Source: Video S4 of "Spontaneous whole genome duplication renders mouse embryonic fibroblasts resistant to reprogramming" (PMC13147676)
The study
The authors culture primary mouse embryonic fibroblasts (MEFs), in which some cells become binucleated, and test how genome doubling relates to reprogramming towards induced pluripotent stem cells with Sox2, Klf4 and Oct4.

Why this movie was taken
It belongs to a set following individual mononucleated or binucleated MEFs through reprogramming; the file does not say which type is followed here. MEFs carry the Oct4-GFP (OG2) reporter (green, reports Oct4 reporter activity, used as a sign of pluripotency). Retrovirally delivered H2B-mCherry (red) marks nuclei. Both overlie phase contrast (grey). Imaging runs from the start of viral infection (about two days) through about seven days in iCD1 reprogramming medium, changed daily. Single panel; printed clock from 0d 3h to 9d 2h, 217 frames, so about 1 h per frame. Scale bar 300 µm.

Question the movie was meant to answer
What happens to the followed cell and any progeny over the reprogramming period: do they divide, how many nuclei do they have, do they survive, and does Oct4-GFP signal appear?

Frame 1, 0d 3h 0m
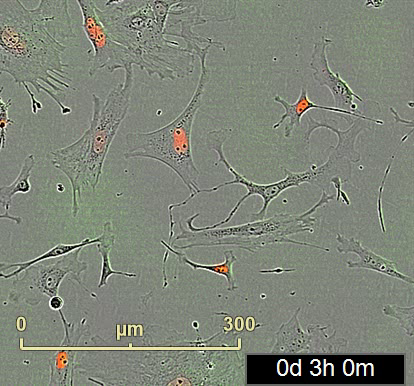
These are primary mouse embryonic fibroblasts, mesenchymal cells that spread on the dish, pull on it through actin-rich protrusions and normally divide into two mononucleated daughters. When cytokinesis fails, one cell keeps both nuclei and a doubled genome. The experiment asks how such cells fare when retroviruses deliver Sox2, Klf4 and Oct4. In other work, the factors first have to silence the fibroblast programme and drive a shift to compact, epithelial-like, fast-dividing cells before the endogenous Oct4 circuitry, reported here by Oct4-GFP, switches on.

At 3 h the cells are still fibroblasts: sparse, flat or spindle-shaped, with long processes and few neighbours. Viral factors have probably had too little time to accumulate. H2B-mCherry already fills some nuclei, so that marker was probably introduced earlier; retroviruses generally integrate only in cells that pass through mitosis, which may help explain why many cells are unlabelled. The large central cell has one smooth oval nucleus with dark nucleoli, where H2B-bearing chromatin is sparse, so it appears mononucleated and in interphase. A small stellate cell nearby also has a single, brighter nucleus. No cell shows distinct Oct4-GFP above the diffuse background, as expected of somatic cells. Which cell is being followed is not yet clear.

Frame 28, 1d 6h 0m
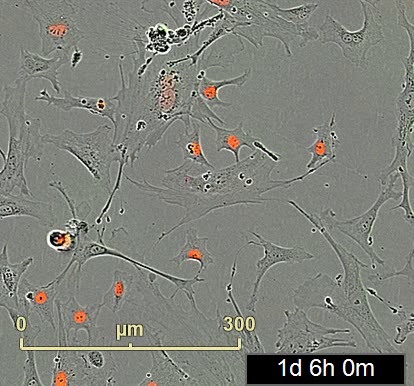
The fibroblasts are still proliferating and migrating, with no sign yet of a switch in identity. The small stellate cell is the clearest case of proliferation: it rounds into a tight doublet at 0d 7h and leaves two mononucleated, spreading daughters by 0d 8h. One daughter rounds at 0d 21h and is two cells an hour later; the other is a doublet at 1d 3h, so the family numbers four by 1d 4h. Intervals of roughly 14 and 20 h between divisions mark a fast-cycling lineage. Other small labelled cells also pair up at about 8 and 17 h. Division therefore explains much of the increase in compact H2B-mCherry nuclei, although immigration and newly switched-on virus may add to it.

The large central cell kept one nucleus and crawled out of the field without visibly dividing. A very spread cell, with fainter H2B over a large nuclear area, now shows what look like two adjacent nuclei, so it may be binucleated, though a lobed nucleus is possible. Vesicles crowd around its nuclei, suggesting stress or heavy endocytic and lysosomal activity. Beside it, blebbed remains indicate that a cell has probably died.

Cells stay spindle-shaped or stellate, without distinct Oct4-GFP, as expected so early.

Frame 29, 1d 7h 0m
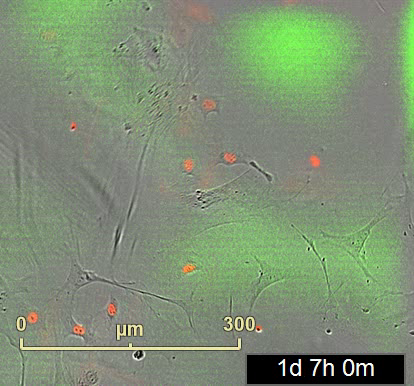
The fibroblasts have not switched on Oct4 in this hour. The sudden glow in the Oct4-GFP channel forms broad patches, much wider than any cell, that cover bare substrate and match no cell outline. It is therefore probably stray light or medium fluorescence from an optical or plate disturbance, possibly fluid handling. Reprogramming would light up individual cells, normally days later.

The labelled cells seem to have carried on largely unchanged. Most H2B-mCherry nuclei keep their spacing after a common shift of the field, remain single, and show no sign of mitosis. The apparent thinning of cell bodies and fading of the large cells come with lost focus and phase contrast, so they are not evidence of shrinkage or death, and the possibly binucleated cell cannot be judged here.

One change may be real: the rounded, H2B-positive cell beside the long spindle cell is no longer there. A mitotic or dying cell holds weakly to the dish, so it may have been washed off, though which it was remains unknown.

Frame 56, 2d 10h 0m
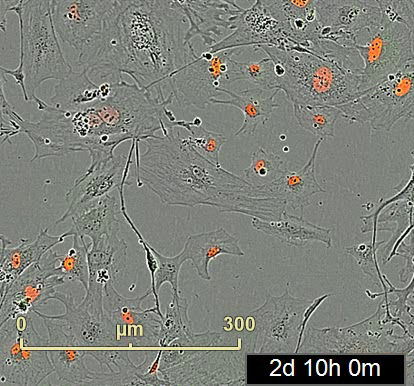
The culture is still fibroblastic, and most cells have outlived the disturbance: by 1d 11h they are attached, spread and moving, without the broad glow, which confirms it was not Oct4 activation. The family of the small stellate cell keeps dividing. One member is a rounded doublet at 1d 9h and two cells by 1d 10h, making five. These flatten and migrate with single nuclei; when two came side by side at 1d 21h they had crawled together. Then another member balls up as a figure of eight at 2d 6h and leaves two daughters about 40 µm apart at 2d 7h, making six. All daughters seen so far are mononucleated, so cytokinesis is succeeding in this lineage.

The very spread, vacuolated cell survives without visible mitosis. Its pale nuclei sometimes overlap into one outline, but two abutting ovals now favour binucleation. Persistent vacuoles suggest stress, perhaps a senescence-like arrest. Another large cell, near the upper right, keeps one big nucleus, also undivided; size alone cannot prove polyploidy.

A faint haze in the Oct4-GFP channel over a granular, H2B-negative cell fades and is probably autofluorescence. No compact epithelial-like colony has formed, unsurprisingly so soon after the expected switch to iCD1.

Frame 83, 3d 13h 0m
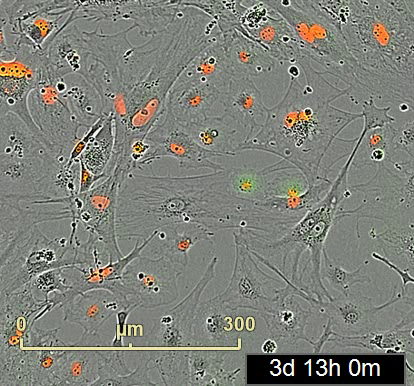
Two small H2B-positive cells now appear to have switched on Oct4-GFP, the first signal confined to individual cells strongly enough to suggest reprogramming. They are sisters from the fast-dividing family. One daughter of the 2d 6h division contracts with a faint haze at 3d 4h, and an hour later two small nuclei lie about 40 µm apart in its place; the rounded mitotic stage fell between frames. They are now about 65 µm apart, both glowing, while the labelled cell just beside them is less so. Matching onset about eight hours after division suggests that the parent was already primed. Dying-cell autofluorescence remains possible until the signal persists. Another family member divided between 2d 14h and 2d 15h, so the family now numbers about eight.

The very spread cell has two distinct nuclei that move apart but stay neighbours, strengthening the case for binucleation; it shows no visible mitosis or distinct Oct4-GFP. The other giant cell kept one large nucleus until 3d 9h; dense granules now partly cover it, so its nuclear state cannot be judged here.

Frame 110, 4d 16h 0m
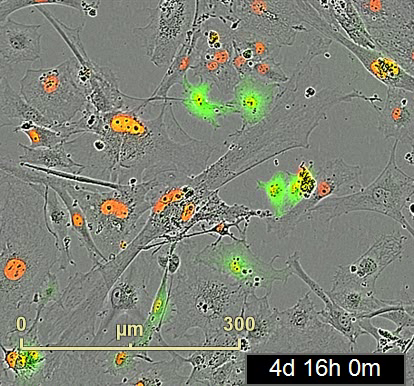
Oct4-GFP activation is now persistent and spreading through the small H2B-positive cells. The first pair brightens and stays attached and motile for 27 h, closing to about 30 µm apart. That makes dying-cell autofluorescence unlikely, although granular remains beside them since about 4d 3h suggest that a neighbour died. A second pair arises between 4d 2h and 4d 4h, when one faintly fluorescent cell becomes two. That parent was the other daughter of the 2d 6h division, so the two pairs are cousins and one ancestor gave rise to all four cells. Their signal strengthens through 4d 16h, while several other cells, including a spindle-shaped one, also glow. Positive cells remain single, with protrusions, so the reporter alone does not show stable pluripotency.

Other small cells have gathered beside the second pair as a cluster that stays negative. Some belong to the same family and divide again at about 4d 0h and 4d 5h, so they are cycling without the reporter; unequal factor expression is a possible reason.

The vacuolated multinuclear cell survives undivided and negative. The other giant again shows one large, bilobed nucleus, and a third, with a bright elongated nucleus, crawls in at 4d 10h.

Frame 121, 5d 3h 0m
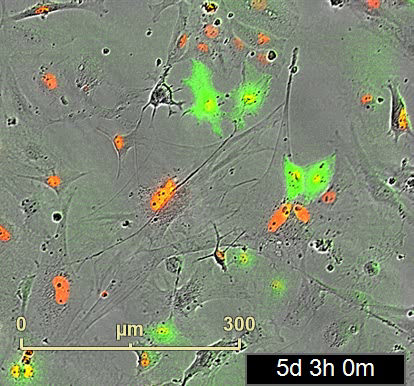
Oct4-GFP-positive cells are keeping the reporter on, and at least one has probably divided. One positive cell, between the vacuolated giant and the scale bar, narrows and retracts by 4d 21h. At 4d 22h two dimmer cells, each with one small nucleus, lie where it was, and they remain apart and positive. That fits mitosis within about an hour with reporter activity inherited, though no mitotic figure is seen. Dilution of GFP or flatter daughters could explain the dimming.

The two earlier pairs brighten without dividing; the first has gone about 46 h as two cells, so strong reporter activity does not yet mean fast cycling. The first pair loses its clinging debris and lies edge to edge, more polygonal, perhaps becoming epithelial-like. The second pair, beside the negative cluster, stays apart and spreads broad protrusions.

The vacuolated giant migrates beside the first pair, its two nuclei side by side, undivided and negative. The two other giants also crawl without dividing: the one with the bilobed nucleus moves away and stretches into a long spindle, and the one with the elongated nucleus follows behind. The broad final haze resembles the earlier disturbance, possibly a medium change, rather than new Oct4 activity.

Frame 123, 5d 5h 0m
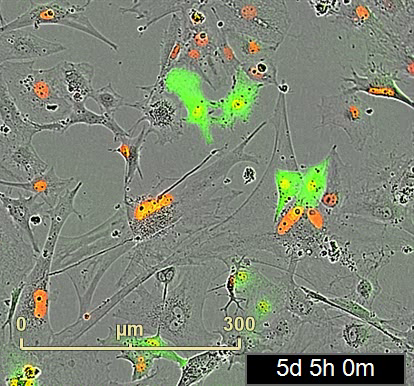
The Oct4-GFP-positive cells are remodelling their edges and contacts without dividing, so reporter activation has not yet ended fibroblast-like movement. In the second pair, one cell broadens its protrusion away from its partner while keeping a tapered tail, probably through actin-driven spreading. Thin bridges span the gap at 5d 4h and then shorten into several close contacts, although the nuclei stay about 55 µm apart. These may be early adhesions, but junctions cannot be identified here. The first pair keeps its broad contact. The positive cell at the scale bar stretches into a spindle, so shape still varies among positive cells.

Two negative cells recover from contraction: a granular stellate cell beside the second pair re-spreads, and a small H2B-positive cell rounds at 5d 4h but re-flattens with one nucleus. That argues against completed mitosis or death.

The vacuolated giant keeps two nuclei, undivided and negative. The broad haze clears within an hour, supporting disturbance rather than Oct4 activation.

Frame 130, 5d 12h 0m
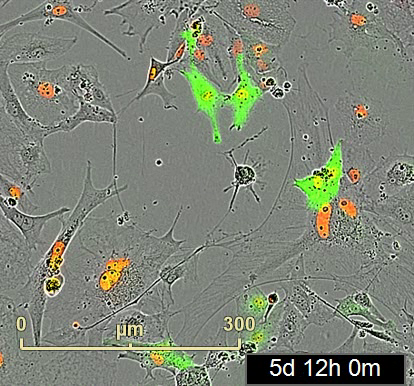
The Oct4-GFP-positive cells survive and stay motile without visible division. In the second pair, one cell withdraws its broad protrusion, leaving a narrow process and a reporter-positive patch among the neighbouring cluster. The nuclei stay single and their bridge persists, so remodelling is probably actomyosin-driven retraction. Beside them the cluster appears to go on multiplying: on its side nearest the pair, three small H2B nuclei become four or five. The first pair becomes more compact as one cell loses its tail. Drifting debris then covers their shared edge, so the obscured boundary does not prove fusion.

The granular, H2B-negative cell crawls into the clearing by 5d 9h, then contracts into a ball held by retraction fibres by 5d 12h. Its earlier recovery was therefore temporary. Dying or stressed contraction is likely, but mitotic rounding remains possible without a nuclear marker.

The giant with the elongated, bright nucleus helps open that clearing, travelling about 100 µm while withdrawing its long processes. It stays reporter-negative and undivided, as do the vacuolated binucleate giant and the spindle-shaped giant, so all three remain mobile without completing a visible cell cycle.

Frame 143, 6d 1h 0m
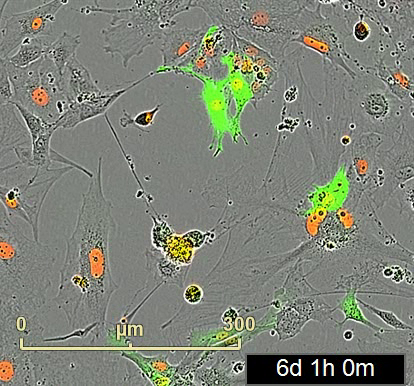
Cell death is now thinning the culture, and it probably takes one Oct4-GFP-positive cell. In the first pair, two nuclei draw to about 15 µm apart in one smooth outline until 5d 20h. At 5d 21h one nucleus remains in a ruffled cell, while a dark, H2B-bearing body sits at its upper tip, and by 6d 1h a similar body lies free. Chromatin condensation and shedding best fit apoptosis, so reporter activation does not guarantee survival. Fusion before nuclear loss cannot be excluded, since no boundary was visible.

The giant with the elongated nucleus collapses into a granular ball by 5d 13h and never re-spreads, so it has probably died. Signal in both channels is likely partly autofluorescence. The spindle-shaped and binucleate giants survive, undivided and negative.

The granular H2B-negative cell re-spreads by 5d 14h without dividing, so its rounding was reversible contraction. The second pair stays bright and undivided, drawing its nuclei to about 40 µm apart and joining at two sites, while one cell sends a long process toward a negative neighbour. In the adjoining cluster the small nuclei crowd more closely, and some cells show faint reporter signal, though glow from the pair may contribute.

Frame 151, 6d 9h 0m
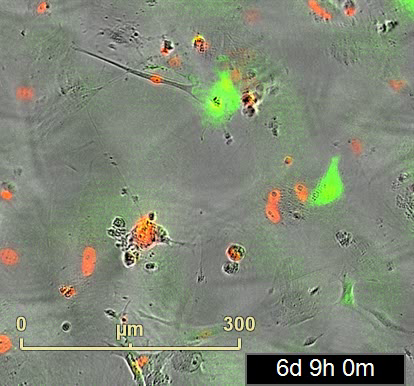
The Oct4-GFP-positive cells stay alive and keep tightening their contacts, but none visibly divides. In the second pair, both bodies broaden and the gap between them narrows to a slit by 6d 8h, while the nuclei stay single, about 35 µm apart. This fits contacts extending along the shared edge, a possible step towards epithelial-like compaction, although junctional proteins are not visible. A bright H2B nucleus from the adjoining cluster now lies against the pair, in a cell with weaker reporter signal.

The first pair's survivor keeps one nucleus and high reporter activity. It overlaps one nucleus of the vacuolated giant around 6d 4–6h, then the two cells part, probably sliding over one another without fusing. The giant crawls away undivided and negative; its longer nucleus looks bilobed, so a third, touching nucleus is possible.

A contracted H2B-positive, reporter-negative cell re-spreads and, by 6d 8–9h, apparently becomes a thin spindle along the second pair's long process, still mononucleate. The final haze and lost focus resemble earlier disturbances, so apparent dimming and thinning are not evidence of reporter loss or death.

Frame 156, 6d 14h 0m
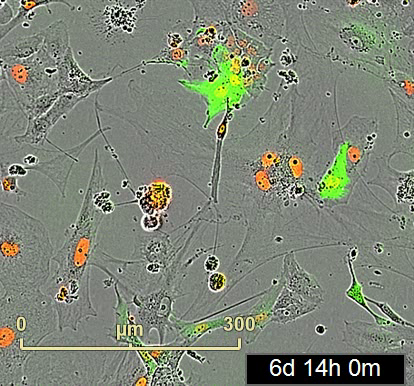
The Oct4-GFP-positive cells outlast the disturbance: with focus restored by 6d 10h, reporter and attachment are intact. In the second pair, the slit is no longer visible and the two nuclei lie about 25 µm apart as pointed protrusions spread outward. This fits compaction, although fusion cannot be excluded and no division is seen in these two cells. The cluster against them packs many small, dim nuclei.

The thin H2B-positive spindle probably glides across the pair: a compact cell sits on its edge at 6d 10h, and by 6d 11h a similar spindle projects from the opposite side. That implies about 50 µm/h, after which its nucleus lingers near the pair while a long process reaches away, perhaps tethered by adhesion.

The vacuolated giant is now better called trinucleate: its long "bilobed" nucleus has resolved into two separate ovals. Without visible mitosis, previously overlapping nuclei are the simplest explanation, though nuclear splitting is possible. It remains reporter-negative, and the first pair's survivor edges away from it, still bright and mononucleate.

A contracted granular cell loses most of its attachments and balls up by 6d 12h, probably dying, with signal in both channels likely autofluorescence.

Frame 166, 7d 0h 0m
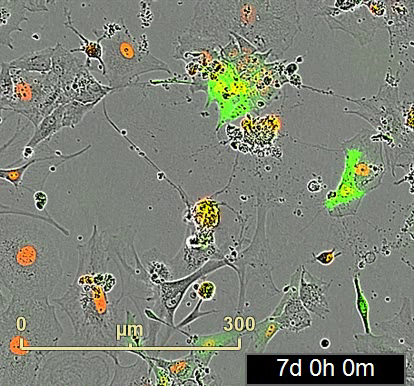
The trinucleate giant dies abruptly without ever dividing visibly or switching on Oct4-GFP. Between 6d 19h and 6d 21h its three nuclei stay separate, elongate and crowd together as the cell narrows. Within the next hour its broad sheet collapses into blebs and round, condensed bodies, held by a taut retraction fibre. Actomyosin contraction probably pulled it about 50 µm towards its last adhesions, beside the second pair. By 7d 0h it is a granular heap, which favours apoptosis or a similar death over mitotic rounding; its signal in both channels is probably partly autofluorescence. Its earlier vacuoles may have marked chronic stress.

The Oct4-GFP-positive cells nearby survive. The second pair withdraws its pointed protrusions and stays compact, with a third bright nucleus from the cluster's edge now against them. The cluster holds about eight small nuclei by 6d 16h, roughly twice the number a day earlier, so it is probably proliferating, and faint reporter signal now extends across it. The first pair's survivor remains bright and mononucleate against a negative neighbour.

The H2B-positive spindle breaks away and crawls about 120 µm by 6d 16h, so its tethering was temporary; it then shortens into a small, contracted cell.

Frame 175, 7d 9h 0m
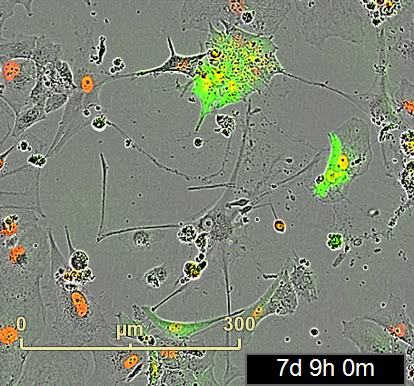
The cluster beside the second Oct4-GFP pair is now switching on the reporter, so the pair belongs to a larger positive patch. The signal climbs gradually over the past ten hours or so and fades with distance from the pair. Since these cells carry their own H2B nuclei, which have been multiplying, activation in the cluster itself is the simplest reading; overlapping spread cells or fusion could also carry GFP there. The pair's two main nuclei remain separate, with no visible division, and a third bright nucleus lies beside them. The patch covers about 9,000 µm², and its crowded inclusions now hamper nuclear counting.

Death continues among weaker cells. A thin GFP-positive spindle collapses into a persistent granular ball by 7d 5h, probably dying. Most of the trinucleate giant's heap disappears between 7d 7h and 7d 8h, as does the other dead giant's ball, consistent with dead material losing attachment, possibly during a medium change.

A small H2B-positive cell rounds beside the first pair's survivor by 7d 3h, stretches into a mononucleate spindle by 7d 7h, then probably contracts again nearby. This favours reversible contraction over mitosis. The survivor stays bright and mononucleate.

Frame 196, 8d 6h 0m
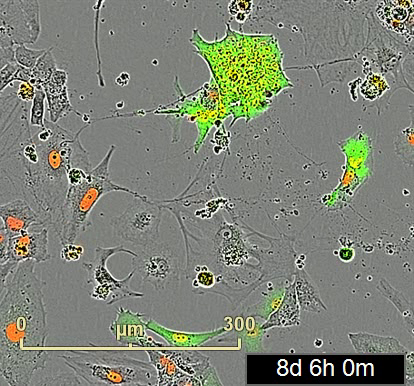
The cluster beside the second Oct4-GFP pair is growing into a strongly reporter-positive colony. Its signal rises gradually until, by 8d 3h, it is nearly even and approaches that of the pair. Over the same time the patch spreads from about 9,000 to 13,500 µm² and its total H2B signal rises by more than half, while separate cells keep steady H2B. Proliferation is therefore likely, although crowding, autofluorescent vesicles and some GFP bleed-through may add to the red signal, and single nuclei and mitoses cannot be resolved. From 7d 23h a sharp boundary separates cluster and pair, which favours reporter activity in the cluster itself over GFP merely overlying it, though transfer by an earlier fusion remains possible. Its straighter, spiked outline suggests tension on peripheral adhesions.

The first pair's survivor slides past its negative neighbour: their nuclei exchange positions by 7d 23h, each stays single, and only the survivor is bright. Near the scale bar's end, one weakly positive cell at 7d 16h is followed by two by 7d 19h, suggesting division or arrival; no mitosis is seen.

An unlabelled spindle cell contracts by 8d 3h and re-spreads by 8d 6h, another reversible contraction. The small contracted H2B-positive cell disappears by 7d 16h, probably dead and detached.

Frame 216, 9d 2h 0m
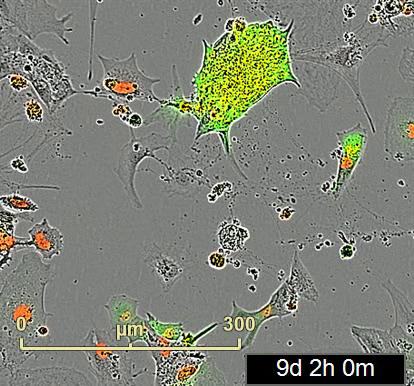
The Oct4-GFP patch is still growing and consolidating at the end of the movie. It covers about 15,500 µm², nearly twice its area two days earlier, and its total H2B signal has risen by about a third since 8d 6h, which fits continued proliferation of the cluster. The second pair progressively draws in against it: the sharp boundary fades by 8d 23h, and at 9d 2h only a narrow positive neck with thin processes projects from one larger, taut-edged patch. Compaction or overlap could explain this, though fusion remains possible. In the same medium, reprogrammed colonies are recognised by Oct4-GFP and a dome shape (PMC9027986). This patch meets the first criterion; a dome or single nuclei cannot be resolved, so it is best called a candidate iPSC colony.

The positive spindle at the scale bar shortens after 8d 16h, and two positive bodies lie there by 8d 23h. Division is possible, but no mitosis is seen. Of the two weakly positive cells nearby, one shrinks to a dense body by 8d 9h, probably dying; the other stays mononucleate. The first pair's survivor narrows but stays bright.

Among negative cells, one H2B-positive cell collapses by 8d 13h and a central granular cell balls up by 8d 16h, both probably dying. The last giant, once with a bilobed nucleus, crawls about 150 µm to the patch, undivided.

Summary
Retroviral Sox2, Klf4 and Oct4 must override the fibroblast programme before the endogenous Oct4 region, reported by Oct4-GFP, opens. One small, mononucleated, H2B-mCherry-positive fibroblast present at 0d 3h founds a fast-dividing family: it divides at 0d 7h, its daughters at 0d 21h and 1d 3h, and descendants at 1d 9h and 2d 6h. The two daughters of the 2d 6h division each divide once more, at 3d 4–5h and 4d 2–4h, and yield the first and second Oct4-GFP pairs, positive from about 3d 13h and 4d 5h. Both pairs then brighten and move without visible division. The first loses a cell at about 5d 21h; the second compacts, its nuclei closing from about 75 to 25 µm by 6d 14h. The neighbouring cluster, including relatives, keeps cycling while negative, turns positive gradually up to 8d 3h, and forms one patch with the second pair that grows from about 8,400 to 15,500 µm² between 7d and 9d. Three giants never visibly divide or switch on; two die, at 5d 13h and 6d 21–22h.

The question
The movie largely answers this if the followed founder is, as is likely, the small mononucleated cell at 0d 3h. It divides repeatedly into mononucleated daughters, some progeny show Oct4-GFP from 3d 13h, and at least one first-pair cell, the second pair and probably cluster relatives persist until 9d 2h in a large positive patch. The file does not label the target, links rest on hourly frames, and the cluster may include unrelated cells. In the final patch neither single nuclei nor a dome shape can be resolved, so it is a candidate iPSC colony. The vacuolated cell, apparently binucleate and later trinucleate, gives the opposite outcome: no visible division, no reporter, death.

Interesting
First, both early pairs descend from one cell that divided at 2d 6h, and each switches on soon after its own division, while relatives lag by days. An inherited primed state, perhaps from shared proviruses, could explain this. Confidence is high for the kinship and low for the cause. Imaging every few minutes with a factor-expression reporter, comparing sisters, cousins and unrelated neighbours, would test it.

Second, early reporter activity and proliferation separate: the bright pairs stop dividing visibly, whereas the negative cluster multiplies and then lights up. High factor dose might open Oct4 early yet slow cycling. Confidence is moderate, since late nuclei cannot be counted and GFP transfer by fusion is possible. Sorting cells by factor level, cell-cycle reporters and differently labelled membranes would help.

Third, three giants crawl for days without dividing or switching on; one contracts and blebs within about an hour, and one survives to the end. Chronic stress or a senescence-like state may block both cycling and reprogramming. Confidence is high for the fates and low for the cause, from three cells, only one with clear multinucleation. DNA content, p21, p53, senescence and caspase assays across many mono- and multinucleate cells would help, as would p53 knockdown.

